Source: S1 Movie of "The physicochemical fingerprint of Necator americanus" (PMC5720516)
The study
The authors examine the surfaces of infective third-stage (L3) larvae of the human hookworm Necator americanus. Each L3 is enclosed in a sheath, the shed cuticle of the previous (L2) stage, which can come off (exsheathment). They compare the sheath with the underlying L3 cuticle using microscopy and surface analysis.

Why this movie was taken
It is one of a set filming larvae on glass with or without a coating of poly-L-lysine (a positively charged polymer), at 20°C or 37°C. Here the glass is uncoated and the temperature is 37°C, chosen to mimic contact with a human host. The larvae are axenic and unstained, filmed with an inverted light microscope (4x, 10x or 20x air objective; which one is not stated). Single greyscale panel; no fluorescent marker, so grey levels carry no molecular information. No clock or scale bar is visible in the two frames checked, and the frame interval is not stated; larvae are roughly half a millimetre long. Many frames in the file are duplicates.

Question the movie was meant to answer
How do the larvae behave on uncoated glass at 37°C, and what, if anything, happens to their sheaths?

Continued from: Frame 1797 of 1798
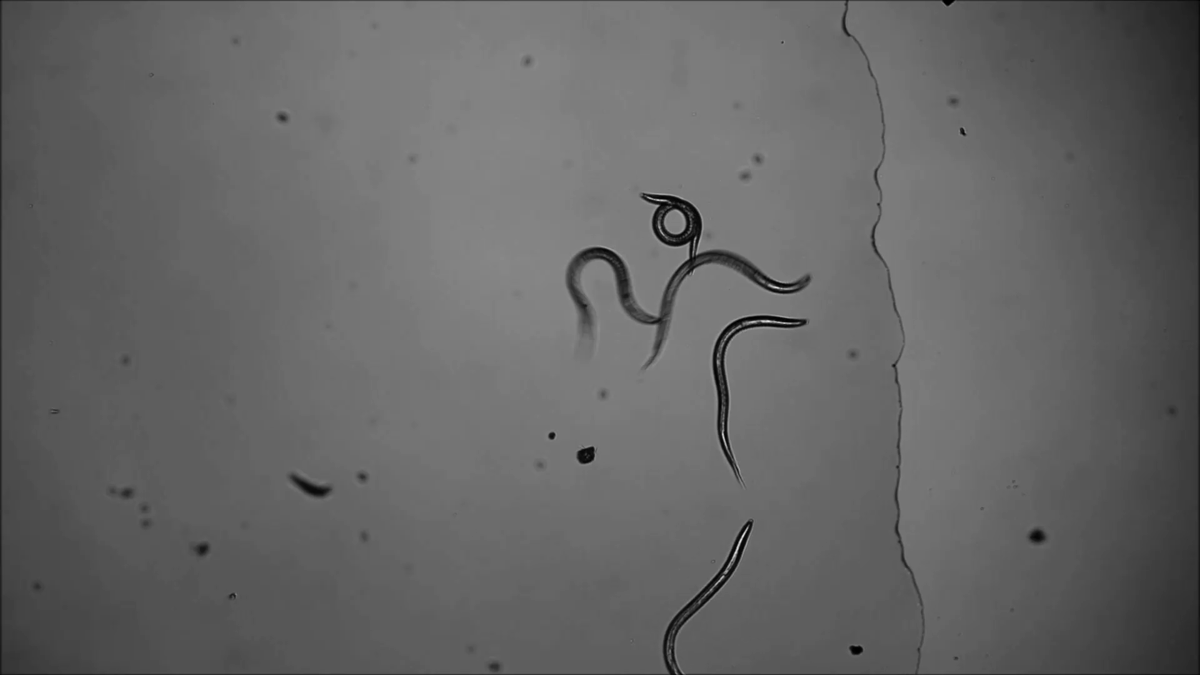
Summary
Infective *Necator* larvae are pressurised tubes: body-wall muscles contract alternately on the dorsal and ventral sides, and internal pressure and an elastic cuticle turn this into bends. The retained L2 cuticle surrounds each larva as a sheath. Times are frame numbers only, as no clock is shown.

At frame 1 two larvae were already joined at their tails beside a pale, wrinkled tube about a fifth of a body length long, probably cast or loosened sheath. Through frames 5–577 the untethered larvae thrashed, crossed and separated, while the pair bent strongly without parting. One bend cycle took about 18–27 frames. Apart from early slide movement, the glass was still until about frame 575, so the pair and the lower larvae really drifted, each by half a body length or more. The pair left view by about 550, came back near 600 because the slide moved, and was gone again soon after 1009. The tube and both tails were still together when last seen. A third larva crossed the junction around 605–622 but was clear by 625.

From 1009 to 1797 the remaining larvae kept bending, coiling and parting. They drifted modestly, probably through thrashing and locally stirred fluid, with further slide movement around 1540–1660. No larva visibly shed a sheath.

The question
The movie answers this partly. On uncoated glass at 37°C, larvae stay highly active throughout, make little directed progress and do not stick firmly to the glass or bind one another on contact; compare frames 173, 625, 1229 and 1797. I saw no exsheathment happen. Clear, tapered tail tips suggest that most sheaths remain on, though the sheath and L3 cuticle are not resolved separately along the body. The tube in frames 1, 154 and 424 suggests earlier shedding or damage, but its origin was not filmed and the pair's outcome is unknown.

The companion movies sharpen this. On uncoated glass at 20°C, larvae bend several times more slowly (about 90–130 frames per cycle, if the frame rates match), and I saw no shedding in the frames sampled. On coated glass at 37°C, a larva crawls head first out of a sheath that stays in place on the glass. Warmth therefore goes with faster bending, and the coating probably helps by holding the sheath while the larva pulls. With one movie per condition, this is suggestive only, and slow exsheathment could be missed here.

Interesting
The tail tether survives vigorous bending by both larvae, yet a third larva crosses it and leaves freely. The tube's blunt free end resembles the front sleeve of the cast sheath in the coated-glass movie, not its fine tail, so it may be the front of a cast sheath whose crumpled remainder snags both tails. I am fairly confident of the link, but not of its cause. High-magnification imaging or electron microscopy of the junction, with labelled sheath, would test this.

Larvae repeatedly curl into closed or nearly closed rings and reopen (around frames 25, 115, 190, 334, 625, 1147, 1321, 1411, 1513 and 1660; one ends coiled at 1797). This may be a reorientation bend or a response to heat or contact. One nearly closed curl also appears at 20°C, so heat is not strictly needed. Coiling is clear; its function is a guess. Counting coils in isolated larvae at both temperatures would separate these.

Larvae contact one another often without lasting adhesion, even after close looping. Two neighbours brought their heads together about every 18 frames (around 1429, 1447 and 1465) and parted each time, as two bodies beating at similar rates would. Like-charged sheaths might repel, or thrashing may simply overcome weak sticking. Confidence in the mechanism is low. Varying salt concentration, or measuring sheath–sheath adhesion with force microscopy, would test it.

